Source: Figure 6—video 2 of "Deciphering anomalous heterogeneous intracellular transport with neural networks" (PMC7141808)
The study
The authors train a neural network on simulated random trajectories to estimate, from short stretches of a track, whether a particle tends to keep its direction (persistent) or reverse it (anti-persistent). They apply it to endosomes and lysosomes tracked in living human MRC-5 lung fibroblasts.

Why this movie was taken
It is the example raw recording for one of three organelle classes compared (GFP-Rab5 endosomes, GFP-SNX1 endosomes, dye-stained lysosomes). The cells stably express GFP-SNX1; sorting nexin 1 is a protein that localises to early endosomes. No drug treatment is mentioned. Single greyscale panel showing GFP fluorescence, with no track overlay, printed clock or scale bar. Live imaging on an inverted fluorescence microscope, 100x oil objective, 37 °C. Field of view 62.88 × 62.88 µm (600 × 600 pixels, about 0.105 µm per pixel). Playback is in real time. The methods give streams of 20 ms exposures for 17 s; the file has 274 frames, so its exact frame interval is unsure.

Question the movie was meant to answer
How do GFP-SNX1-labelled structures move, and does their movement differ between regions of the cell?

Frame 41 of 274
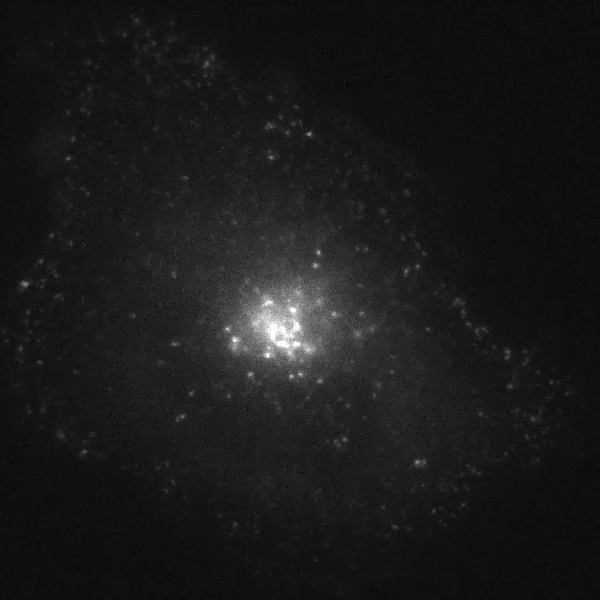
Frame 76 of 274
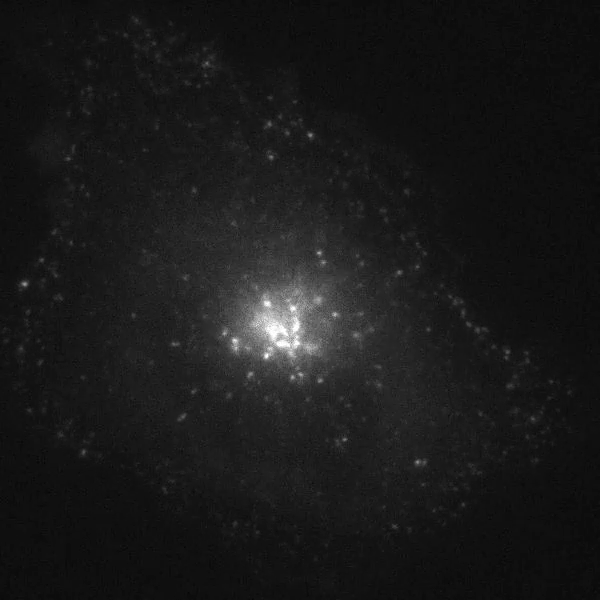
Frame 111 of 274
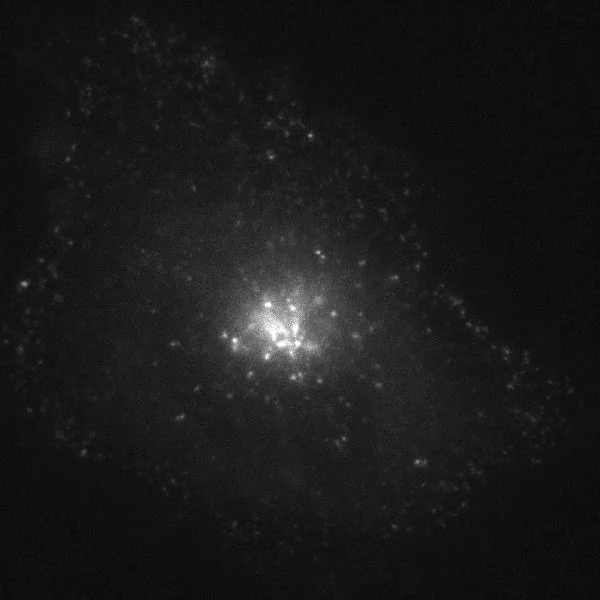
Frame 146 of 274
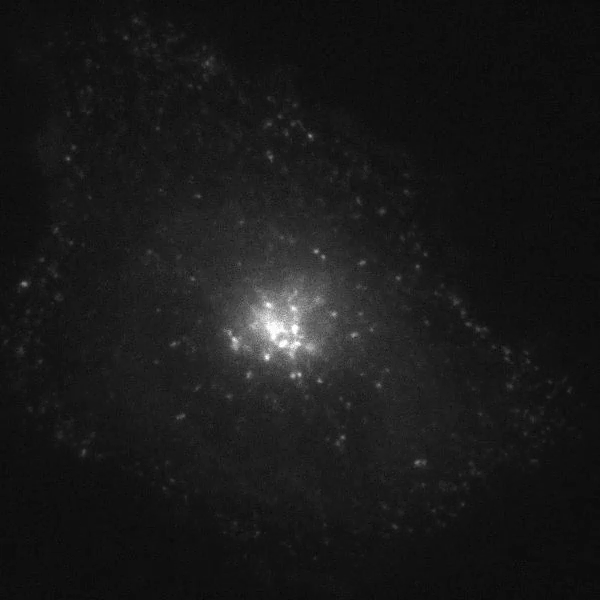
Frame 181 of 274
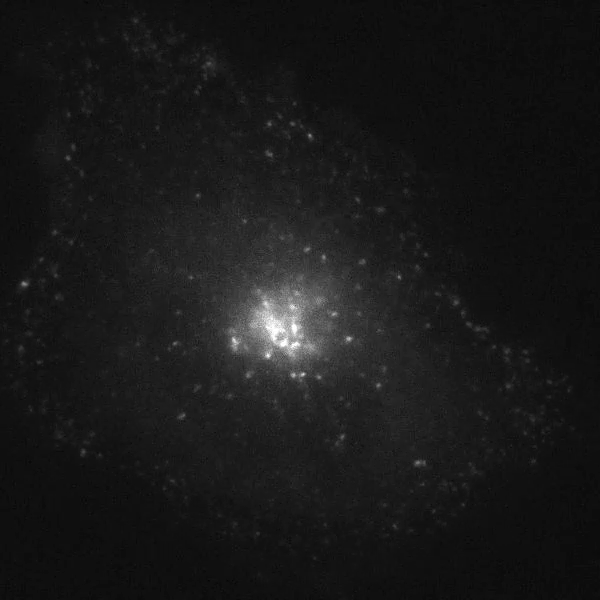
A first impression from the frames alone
One endosome docks on another, the doublet becomes compact, then a single unit moves back out along the incoming path. Seen: an endosome runs inward and reaches a nearly stationary one by about frame 41. The two form an elongated doublet for roughly 100 frames, which looks round and single by about frames 181-211. From about frame 219 this spot moves outward by about 1 µm, roughly back along the incoming path, and no spot remains at the meeting place. The notes describe the arrival and the late outward run separately, without linking them. Inference: contact may have led to fusion or firm tethering, followed by a change in the dominant motor on the joint organelle. If so, contact between endosomes could reset transport direction, which a track-by-track persistence analysis would not see. Alternatives: the doublet rotated end-on, or one endosome left while the other dimmed.

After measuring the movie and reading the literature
One docked endosome pair swivels, then leaves together
In one event in one cell, an endosome runs into another and stays beside it; instead of visibly merging, the two glowing spots swing more than half a turn around each other and then move about one micrometre back outwards as a pair.

This is one event in one cell: 1 of 62 isolated pairs followed in this movie, 0 of 73 in the Rab5 movie and 0 of 33 in the lysosome movie. Whether membranes fused, which motors acted, and whether contact caused the reversal cannot be tested here.

An SNX1-labelled spot (B) runs 1.4 µm inward and stops against a nearly stationary brighter one (A) at about frame 40. From about frame 214 the pair goes back outward by about 1.1 µm, close to the incoming line, and leaves nothing at the meeting place. So far the first reader is right. The single compact unit is wrong: two spots fit better than one broad spot in every frame after 36, never closer than 0.33 µm, and 0.5 µm apart again at the end. What looks round at frames 190-216 is a swivel in the image plane.

The line joining the spots turns from 33° to 247°, about 170° of it in frames 180-226, in small continuous steps also seen in unaveraged frames. The brighter spot is upper right before and lower left after. The centre hardly moves at first; then A passes B and leads outward. Summed brightness never falls to one spot before the run, though it drops about 15% as the run begins, unexplained.

Attachment is inferred. While docked, the spots' displacements correlate at 0.80-0.90 along the pair axis, well beyond a circular-shift null, but not across it (-0.17 to 0.20). That fits a link that can pivot, but also two cargoes on one microtubule shifting lengthwise. A also travels further than B (1.27 against 0.85 µm). I put attachment at about 80%. Two tethered organelles and one body with two SNX1 patches look alike; Figure 6-supplement 1 shows SNX1 puncta beside or around Rab5 rings, so the second is plausible. Departure comes about 175 frames after contact, so a contact-triggered reset is not supported.

Figure 6 shows this cell with one track along the incoming path to the docking site, but no pair, swivel or return. The other SNX1 figures opened show different single tracks or pooled statistics, and the text passages searched do not mention such contacts.

Endosome collisions with and without fusion are known (PMC10397212), as are endosome rotations before movement resumes (PMC11304332). What is left as new is only the combination, seen once. Two likely papers could not be opened. Its main use is as a caution that a doublet may be tracked as one particle.

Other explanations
1. Coalescence into one compact spot: <5%. Against: two spots at every frame, they separate again to 4.7 px, brightness ranking kept. Membrane fusion with two SNX1 patches left apart is not excluded by this.
2. Doublet rotated end-on: about 3%. Against: separation never below 3.1 px, angle sweeps continuously in plane; tilt could explain shortening from 4.5 to 3.3 px.
3. One spot left while the other dimmed: <2%. Against: intensity and two spots kept.
4. No attachment: two cargoes on the same moving microtubule, or A passing B on parallel tracks: about 15%. For: correlation only along the axis and not across it, which a shared filament moving lengthwise would also give; A travels further than B; the axis lies near the transport line. Against: proximity for about 230 frames, swivel about a nearly still centre, joint departure.
5. Drift, repeated frames or saturation: excluded (spots peak near grey 100 of 255).
6. Spontaneous reversal unrelated to contact: not excluded for the cause of the outward run; reversals occur in minimal dynein-kinesin vesicles without regulators (PMC10662051, abstract only).

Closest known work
Nearest opened: PMC10397212 (passages), lattice light-sheet imaging of APPL1/EEA1 endosomes with kiss-and-run contacts, collisions leading to fusion, and conversions. Same: endosomes collide and stay or leave, with or without fusion. Differs: two markers, outcome is conversion; passages read describe no swivel or joint reversal.
PMC11304332 (opened, passages): abrupt endosome rotations during pauses and runs, linked to motor exchange before movement resumes; cites Kaplan 2018 for greater rotation after reversal. Same: rotation before movement resumes. Differs: probe inside one endosome, no pair.
Left as new: only the combination, seen once, of docking, in-plane swivel of the pair and joint outward departure.
PMC5846296 (Kaplan 2018) and PMC6026372 (Gao 2018): not available. PMC9845747 (opened, passages): review, no matching event in passages returned. PMC9359993, PMC5638882 and PMC10662051: abstracts only. Skjeldal 2012 on endosome fusion inducing motility and fission: recalled, not returned by search, an untested lead that could reduce novelty.

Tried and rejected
First pair census by blob detection and linking missed the index pair, so its negative result is discarded; the two-spot follower recovers it. Its counts cover isolated pairs only and exclude the crowded perinuclear cluster. A check returned nothing. The lysosome 226° hit is a single large body; the lysosome hit with 91 px excursion is an elongated mover that shows no docking. Coupling in image x and y (0.76 and 0.04) was replaced by coupling along and across the pair axis, which succeeded along and failed across. Contact-versus-randomised reversal test: not possible with one event. The idea that contact resets transport direction is dropped as a conclusion.

